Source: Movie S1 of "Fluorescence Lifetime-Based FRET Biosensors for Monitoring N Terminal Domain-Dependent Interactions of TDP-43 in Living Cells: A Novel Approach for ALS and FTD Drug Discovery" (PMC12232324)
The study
The authors build live-cell biosensors of TDP-43 self-interaction, screen approved drugs with them, and test a hit compound, ketoconazole, in cells and in C. elegans, including a strain expressing human TDP-43 in all neurons (OW1601).

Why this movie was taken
It is one of six swimming-assay recordings (two strains; untreated, DMSO or 10 µM ketoconazole). This one is the untreated control strain OW1603 (dvIs15 [unc-54(vector) + mtl-2::GFP]), without human TDP-43. Worms synchronized at L1 were grown for 3 days to L4, washed, placed in M9 buffer over agar in a 12-well plate, left for 1 min, then recorded for 30 s. Single greyscale view, worms dark on a light background; no fluorescence is shown. No scale bar or clock is visible. Body bends per 30 s were counted with wrMTrck in ImageJ.

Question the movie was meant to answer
How do untreated control worms move in liquid, and how often do they bend their bodies?

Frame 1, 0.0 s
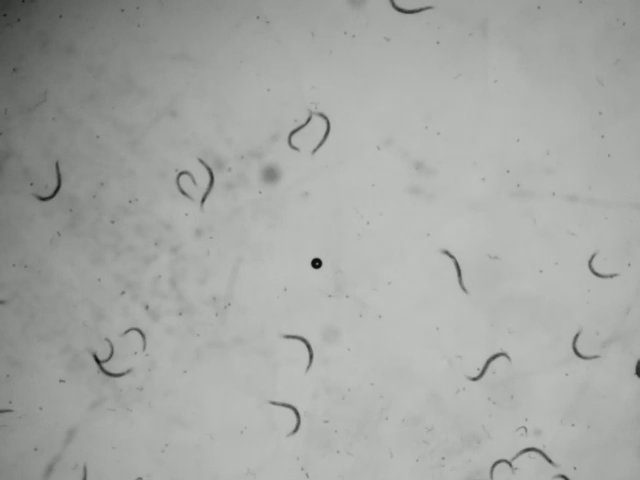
These are *C. elegans* at about the L4 stage, suspended in buffer and relying on a compact motor circuit to swim. In this species, cholinergic motor neurons along the nerve cord excite body-wall muscle on one side while GABAergic neurons relax the opposite side. Stretch feedback within the motor neurons helps pass each bend from head to tail, and the pressurised body and elastic cuticle convert contraction into bending. In low-resistance liquid the wave becomes longer and faster than in crawling, so the whole body tends to form a single C that flips from side to side, typically once or twice per second per full cycle.

The assay uses bend rate as a readout of this circuit. OW1603 carries no human TDP-43, so it sets the baseline against which pan-neuronal TDP-43 toxicity, and any rescue by ketoconazole, can be judged.

Most worms here are held in smooth C-shaped arcs, as expected if muscle on one side is shortened along much of the body, while a few are S-shaped or nearly straight, probably between opposite bends. The mixture suggests that each animal runs its own rhythm, unsynchronised with its neighbours. A much smaller curved worm is probably a younger larva. Posture alone cannot give bend rate; that needs the following frames.

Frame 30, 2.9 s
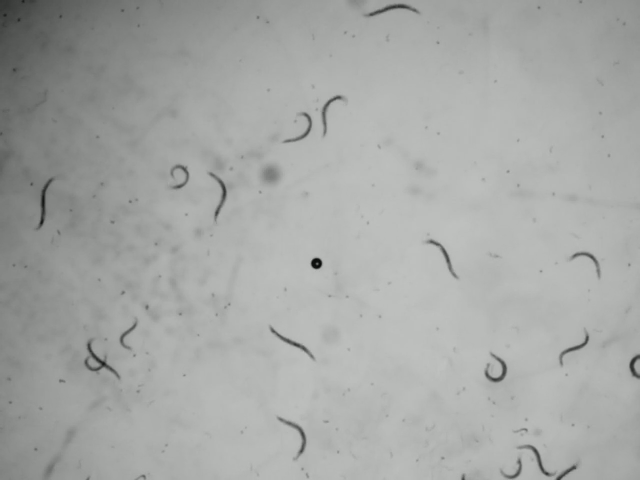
Most of these control worms are swimming steadily, with dorsal and ventral body-wall muscle taking turns to shorten. The lower of the two central animals shows it best: its C reverses at nearly every half-second sample yet it barely travels, which fits about one full cycle per second. Sampling this coarse could hide a faster rhythm, though about three cycles per second would be unusually fast for this species. Neighbours flip out of step, supporting independent rhythms, and the tiny worm flips too, so it is a live, swimming animal.

Two worms toward the lower right break the pattern. One curls into a ring by 1.9 s and has reopened into an S by 2.9 s; the other tightens from about 1.9 s and is still coiled. Muscle on one side probably stays contracted instead of handing over, as in the deep turns crawling worms use to reorient. Such coiling occurs here without human TDP-43, so it belongs to the baseline, and pauses like these could lower an individual's bend count.

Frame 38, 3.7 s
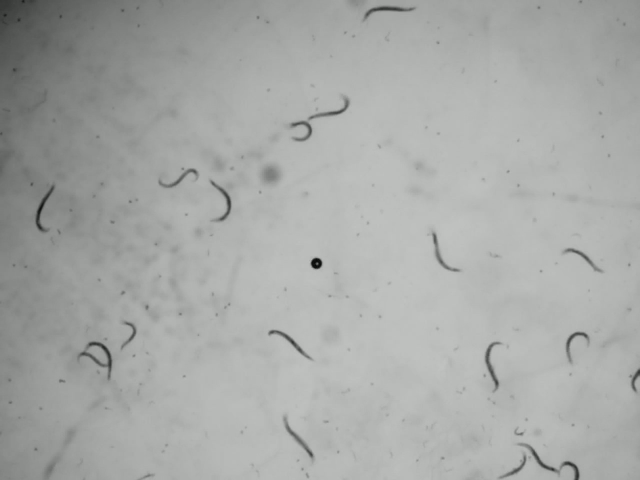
Each bend now reads as a travelling wave, which is how muscle on one side hands over to the other. The upper right-hand swimmer reverses its arch starting at one end while the other end still holds the old curve; it is fully reversed by about 3.4 s and is arching back by 3.7 s. If it is swimming forward, the leading end is the head, and stretch feedback is probably recruiting the segments behind it. One cycle therefore takes roughly 0.8 to 1 s. The lower central animal fits this too, reversing and almost straightening again, so the faster alternative of three cycles per second is unlikely.

The coiled worm is released in the same way: one end straightens and then bends oppositely while the far end stays hooked. Another animal, left of centre, tightens into a ring and opens by 3.7 s, while one above it stays curled. Coiling is thus shared by several controls. The upper central worm bends only weakly, probably reflecting natural variation in swimming vigour.

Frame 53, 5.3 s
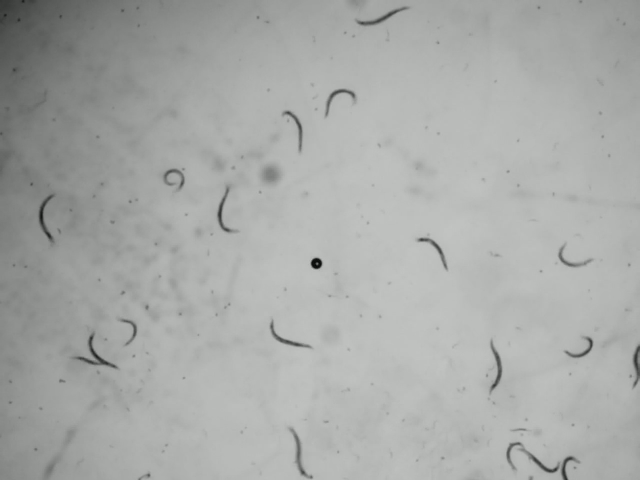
The control population contains two tempos. In steady swimmers, dorsal and ventral muscle exchange roles on a stable rhythm: the upper right animal, its neighbour toward the centre and the lower central worm each complete a cycle in about 1 to 1.1 s. That slightly lengthens my earlier estimate and would give nearly 30 full cycles in the assay, or about twice that if each half-stroke were scored.

The two worms below the right-hand pair are slower. One keeps the same side shortened until about 4.7 s, passes through an S and has reversed by 5.3 s; the other needs most of the interval to change a deep arch into the opposite hook. Their handover is probably delayed, rather than muscle being weak, since the bends remain deep.

Left of centre, one worm curls nearly into a ring, opens, then curls the opposite way by 5.3 s. Its coils therefore look more like exaggerated strokes on both sides than one-sided reorientation turns, as I suggested earlier. The curled worm above it has resumed bending both ways.

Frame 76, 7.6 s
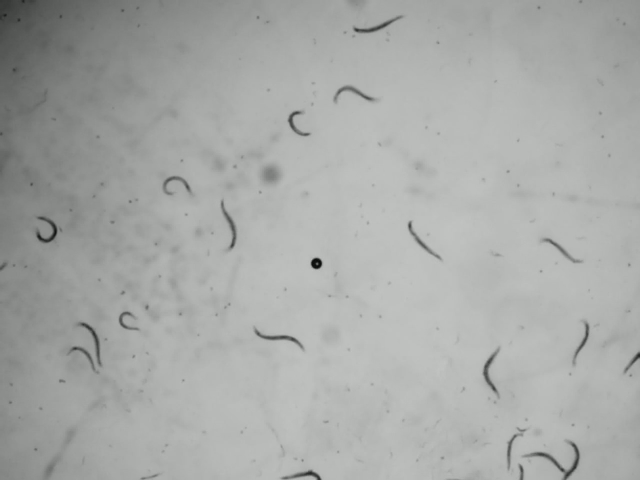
Bend tempo now looks like a changeable state of the motor circuit rather than a fixed trait, which corrects my division of these controls into two tempos. Of the two slower right-hand worms, the outer one now switches sides repeatedly at about 1.3 s per cycle. Its neighbour takes about 1.5 s between matching deep bends and lies nearly straight between them, at 6.6 to 7.0 s, without an opposite bend. The upper right swimmer holds close to 1 s.

The steady swimmer next to it, toward the centre, loses its rhythm from view. At 6.3 s its visible body is about a quarter shorter and darker; it then bends only shallowly, around 6.8 s, and is straight again by 7.3 s. It has probably rolled or tilted, turning bends toward the viewer, where a count would miss them. About 30% of young wild-type adults mix left-right head bends and flips into swimming (PMC12593005).

Amplitude also matters. The curler left of centre closes rings at about 5.5 and 6.9 s on opposite sides, opening through an S between them, so its deep half-strokes take about 1.3 s. The leftmost worm bends deeply to one side near 6.0 and 7.5 s but only shallowly between, so drive to its dorsal and ventral muscle is probably unequal, which could steer it.

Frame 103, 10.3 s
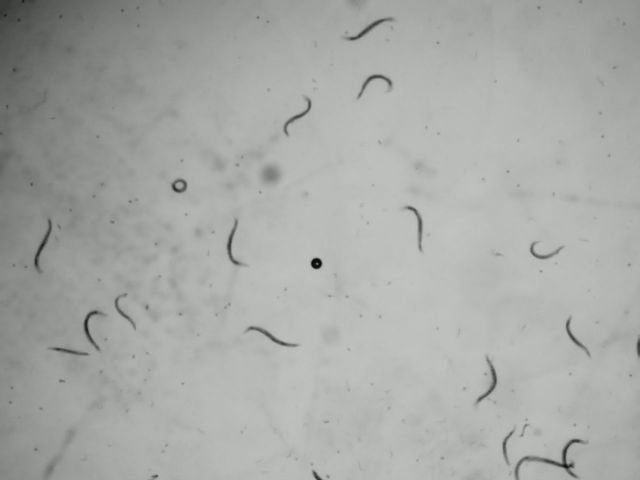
These controls keep adjusting the depth of their strokes while the alternating motor pattern continues. The second swimmer from the top is the clearest pacemaker: its arch flips side at each half-stroke, giving cycles of about 0.9 to 1.1 s.

The leftmost worm opens its deep curl and then alternates well-developed bends on both sides about once per second. The unequal dorsal-ventral drive I suggested earlier was therefore transient, probably a brief steering bias.

Coiling slows the handover rather than abolishing it. The curler left of centre is closed at about 8.1 s, swings its leading end out through an S by 8.7 s, and winds into a ring on the opposite side by 9.5 s, which is still tightening at 10.3 s. Contraction has passed fully to the other side, but each ring is held well beyond a normal half-stroke. The worm above it winds to a near-ring at 9.4 s and is an S by 10.3 s.

The upper of the two central worms shows almost no lateral bend from about 8.2 to 9.2 s, and its visible body is about a quarter shorter and darker at 8.5 s, so it has probably rolled or tilted. Coils and rolls would both lower an individual's count without implying weak muscle.

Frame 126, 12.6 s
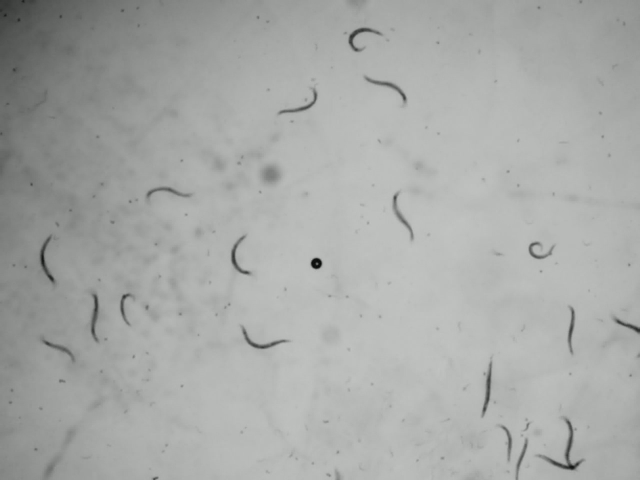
These controls move reversibly between coiling and swimming, so a coil looks like a temporary motor state rather than failing muscle. The curler left of centre stays ringed until 10.7 s, when one end is freed, becomes an S by 11.1 s and is nearly straight by 11.5 s. It then makes ordinary bends to alternate sides, reversing about every 0.5 s. Muscle on the coiled side has probably relaxed enough for the ordinary alternating rhythm to resume; whether the coil was an active turn or a delayed handover remains open.

The upper right-hand swimmer shifts the other way. After bending to both sides, it deepens one bend from 11.8 s into a near-ring at 12.6 s. The second swimmer from the top also holds and deepens an arch before reversing, stretching its cycle to roughly 1.1 to 1.3 s, so my "clearest pacemaker" is not fixed. The leftmost worm keeps close to 1 s.

The worm at lower right stops bending sideways from about 12.0 to 12.6 s. Its visible body is at first up to a fifth shorter, with a dark lower tip, so that end has probably bent toward or away from the viewer. Averaging over the full recording should therefore represent each animal better than a short excerpt.

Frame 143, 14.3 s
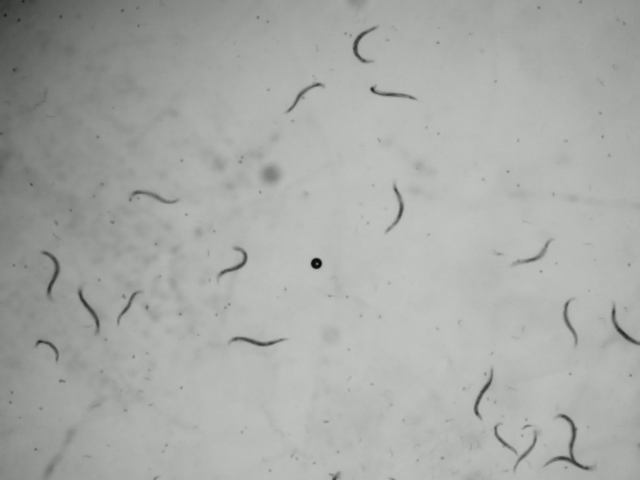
Coiling now looks like a common part of these controls' swimming, since even my earlier pacemaker enters it. The second swimmer from the top winds into a closed ring by 13.5 s, flattens, then is nearly straight by 14.0 s; the flattened loop was probably tilting out of the focal plane. The upper right-hand worm stays ringed until about 13.2 s, then frees one end and passes through an S. A small worm at left does much the same, and the worm left of centre tightens until 14.0 s before opening. Their closures are staggered, which argues against a shared trigger. Release within a few tenths of a second suggests that the contracted muscle relaxes normally.

Meanwhile, the upper-left swimmer and the one right of centre repeat matching bends about every 0.85 s, while the leftmost pair take about 1.1 s. A steady swimmer can thus fit nearly two cycles into one long coil, so time spent coiling could spread individual bend counts widely.

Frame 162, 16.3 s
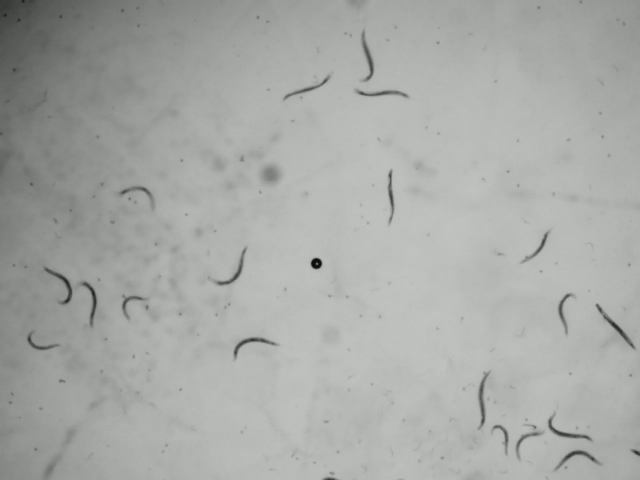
In these controls a deep bend seems to lengthen one stroke rather than slow the whole motor rhythm. The inner worm of the right-hand pair shows this best: it tightens into a near-ring by 14.9 s, passes through an S by 15.4 s, bends the other way, and is back on its first side by 16.3 s. The deep side lasts at least 1 s, the return stroke about 0.7 s, so handover was probably delayed on one side only. At lower right, another worm stays hooked from 14.6 to 15.4 s, then unwinds and reverses by 16.3 s.

The swimmer above the pair repeats matching bends about every 1 s, and the upper-left worm still takes about 0.85 s. Yet two of the top three worms now take about 1.4 s without ringing, so coiling is not the only source of slower counts. The outer right-hand worm is nearly straight at both 16.0 and 16.3 s, perhaps a brief pause, though two samples cannot prove it.

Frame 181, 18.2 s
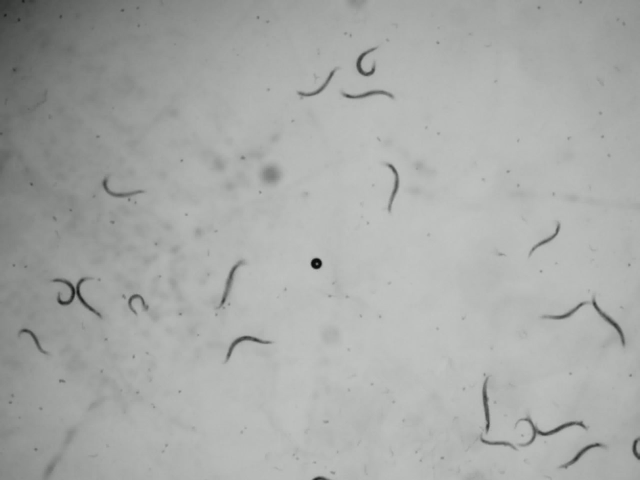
One control now repeats an asymmetric stroke, so muscle on one side probably hands over late in successive cycles. The inner right-hand worm deepens its hook from 16.3 s into a ring at 16.9 to 17.2 s, unwinds to a reversed bend by 17.9 s, and has nearly flattened by 18.2 s. This is the same side that coiled about 2 s earlier. The top worm, by contrast, reverses its bend from one end and is winding into a ring.

Its outer neighbour stays nearly straight until about 16.9 s, then bends from one end, which supports the brief pause I suggested. The swimmer above them looks straight from 16.9 to 17.6 s, but its visible body is about 30% shorter at 17.1 s, and the swimmer right of centre shortens by about a quarter and darkens at 16.5 s. Both have probably rolled or tilted, carrying dorsoventral bends out of view, and bends hidden this way could be missed in a count.

Elsewhere the rhythm continues: the upper-left worm averages about 0.85 s per cycle and the worm left of centre about 1 s, while the leftmost worm has slowed to roughly 1.6 s.

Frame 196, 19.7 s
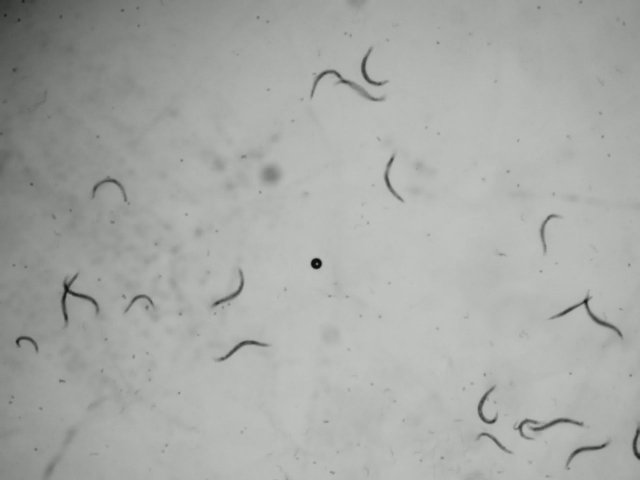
One control breaks off its motor rhythm and then bends again. The worm at lower right holds an almost straight body from about 18.3 to 19.0 s, hooks its lower end by 19.2 s, and carries the bend along its body into a deep C by 19.7 s, on the same visible side as its bend before the pause. The hook starts at the end that leads its slow travel, probably the head. While straight, its visible body shrinks by only about a tenth, so large bends hidden toward the viewer are unlikely, but a partial roll is not excluded. Otherwise alternating drive to its dorsal and ventral muscle probably lapsed briefly. Contact with the worm below could have contributed, but other touching worms keep bending.

The inner right-hand worm completes bends to both sides without closing a ring, so its repeated asymmetric stroke was temporary. Its outer neighbour, which paused earlier, now reverses deeply, at about 1.3 s per cycle. The top worm unwinds from its coil and returns to the same side within about 1.5 s, while the upper-left swimmer slows slightly to about 1 s. Pauses thus join coils as a likely source of lower counts.

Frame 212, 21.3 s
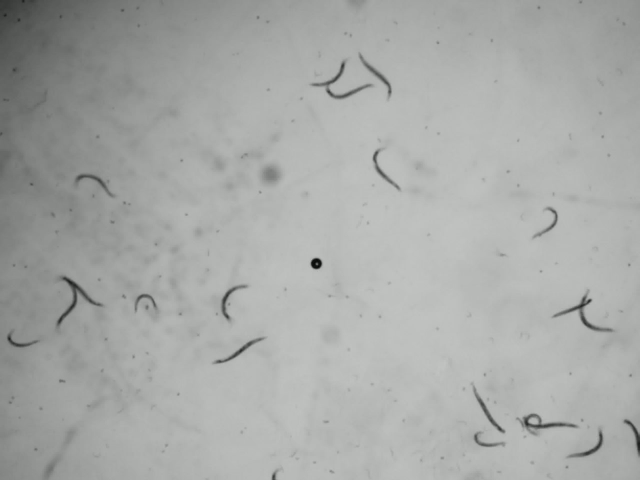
The paused control at lower right makes only a single stroke before its motor rhythm lapses again. It holds its deep C until about 20.1 s, opens by 20.5 s and stays nearly straight to 21.3 s without bending the other way. The contracted muscle has probably relaxed without the opposite side taking over, letting the elastic, pressurised body straighten. Its full length stays visible throughout, so bends hidden toward the viewer are unlikely here. Its lower neighbour lies close by but still bends to both sides, so contact alone is a weak explanation.

Elsewhere the pattern generator is very regular. The upper right swimmer repeats the same sequence of postures about every 1.05 s, while the upper-left worm and the one right of centre take about 0.8 to 0.9 s. Beside the paused worm, two animals lie across each other: their bodies are distinct at 20.4 to 20.6 s and together look like one loop with a straight tail by 21.3 s. With the crossed right-hand pair, such overlaps could affect automated bend counts.

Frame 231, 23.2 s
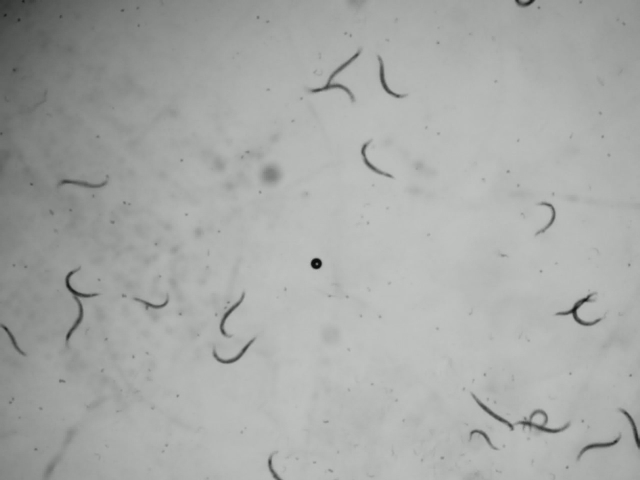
One control now shows single strokes separated by rest, rather than visible alternation. The worm at lower right bends from its lower end again at 21.5 s, about 2.4 s after its last stroke began there, holds a deep C on the same visible side to 22.2 s, and is nearly straight from 22.6 s without an opposite bend. Its muscle clearly can still contract and relax, so the gap may be in the rhythm's drive to the opposing side. Another possibility is that it rolls over between strokes, which would put successive dorsal and ventral bends on the same visible side; wild-type swimmers are known to flip in this way (PMC12593005).

The upper right swimmer, very regular until now, winds into a near-ring by 21.9 s, reverses by 22.6 s and regains its starting hook only at 23.2 s. One deep bend thus stretches its cycle from about 1.05 to 1.4 to 1.9 s, depending on which posture is matched, mostly through the coiled side. The upper-left worm and the one right of centre keep about 1 s.

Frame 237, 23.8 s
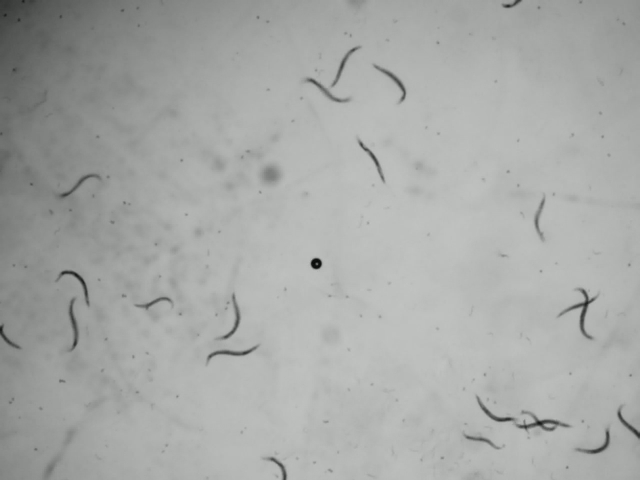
Several controls now show a whole muscle handover, in which a new bend starts at one end and replaces the old one along the body. The upper-left swimmer begins curling at one end by 23.3 s, reaches its tightest C at about 23.6 s and is an S by 23.8 s, with that end already released and the far end still hooked. Such a half-stroke takes roughly 0.5 s, with no extra reversal hidden inside it. That supports a cycle near 1 s and makes the much faster rhythm I once could not exclude very unlikely.

In the touching leftmost pair, bends start at the free ends and run toward the contact. If both are swimming forward, they are probably tail to tail, each following its own circuit.

The upper right swimmer reverses in about 0.5 s, so its long coiled cycle did not leave it slow. The pausing worm at lower right hooks its lower end again, about 2 s after its last stroke began. Just before, at 23.4 s, its visible body is slightly shorter with a dark lower tip, so that end probably bends toward or away from the viewer, which makes a roll more plausible than simple rest.

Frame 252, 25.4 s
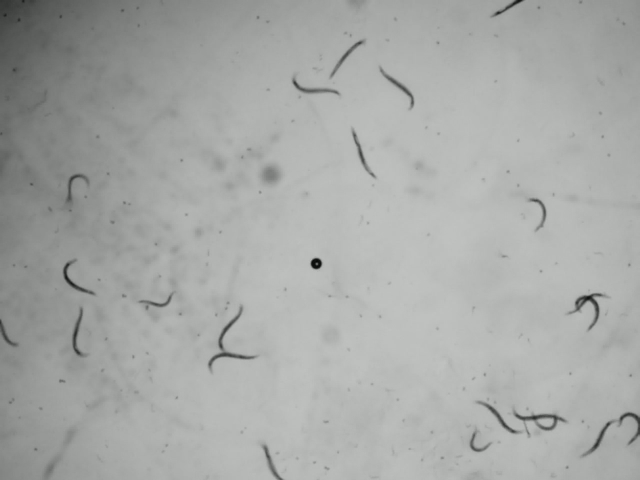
The control that had been pausing at lower right visibly alternates again. Its lower end is bent one way at 23.8 s, swings to the opposite side by 24.8 s, forms a clear opposite arch at 25.1 s and is turning back by 25.4 s, making an S, so a cycle takes at least 1.6 s. The missing opposite strokes were therefore temporary, not a lasting defect in that muscle or its motor neurons; they reflect either a lapse in drive or bends turned out of view by a roll.

The swimmer right of centre offers a parallel. Its leading end darkens at 24.6 s, the body lies straight to 24.9 s, and its next shallow bend at 25.1 s falls on the same side as the one at 24.3 s, as expected if it rolled between.

The upper-left swimmer curls nearly into a ring at 24.3 s and into the opposite near-ring at 25.1 s. Each half-stroke now takes about 0.8 s instead of 0.5 s. Both sides deepen and slow together, unlike the one-sided delays seen before.

The upper right swimmer is back at about 1.05 s per cycle, so its coil did not reset it to a slower rhythm. The small worm below the former pauser stays curled to one side from about 24.3 s.

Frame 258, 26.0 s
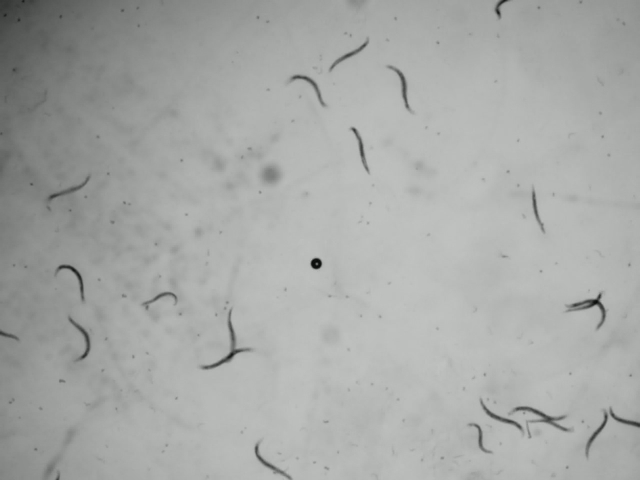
Most of these controls complete one whole muscle handover here. The upper-left swimmer goes from a deep hook through an S at 25.5 s to the opposite arch by 25.7 to 25.8 s, a half-stroke of about 0.7 s, only slightly quicker than its last. In the leftmost pair, both animals reverse their C, again starting at their free ends, which fits the tail-to-tail reading.

The upper right swimmer breaks its visible rhythm: its C relaxes by 25.7 s, but then it stays almost straight to 26.0 s with only a faint opposite bend. Its full length is still visible, so a brief pause and the start of a roll are both possible. The swimmer right of centre bends shallowly to the same side once more at 25.6 s, its leading end dark, and begins an opposite bend by 26.0 s.

The small worm at lower right releases its long-held curl into an S by 25.7 s. Beside it, the two overlapping animals open their loop into separate crossing bodies.

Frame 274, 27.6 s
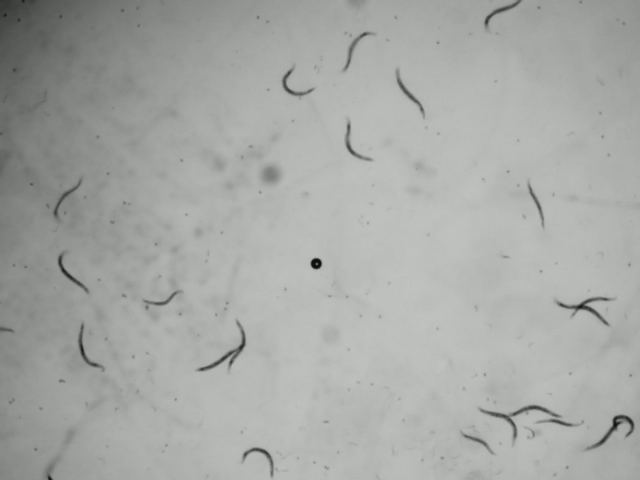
The upper right swimmer has probably rolled or tilted rather than stalled. Its visible body shortens to less than half its normal length and darkens, reaching an extreme at about 26.8 s, then regains full length by about 27.5 s with little lateral bend. That fits bending or tilting toward the viewer, with more tissue stacked along the light path. Its muscle may therefore be active while the bends go uncounted.

Elsewhere alternation is robust. The top worm, the swimmer just left of it, the central worm, the lower of the leftmost pair and the bottom worm each return to matching bends in about 0.9 to 1.1 s, with their strokes still staggered. The former pauser at lower right now arches to both sides at about 1.2 s per cycle, so its recovery has held. The upper-left worm coils into another near-ring at 26.5 s and bends the opposite way by 27.3 s, keeping its alternation while its strokes stay slow.

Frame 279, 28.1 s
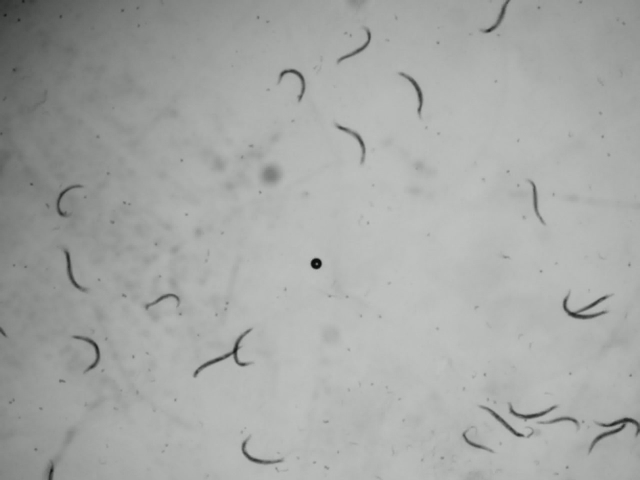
The motor circuit is passing bends from one end of the body to the other, and the leading end begins its next stroke before the far end has finished the last. The central worm shows this: its upper end curves the new way at 27.7 to 27.8 s, the bend moves through mid-body by 28.0 s, and by 28.1 s the upper end is unbending while the lower half is still arched. The swimmer to its upper right sends its bend the other way, from its lower end upward. Each has been drifting toward the end where its bends start, so both are probably swimming forward, facing opposite directions.

The lowest left-side and bottom worms each reverse a C in about 0.4 to 0.5 s, again close to one cycle per second. The upper-left worm does not: it bends one way from 27.7 s and only tightens that C to 28.1 s.

The upper right swimmer, above the crossed pair, shows shallow lateral bends again: its upper end curves one way, then the other by 28.1 s. That fits, though does not prove, a roll back into the plane of view.

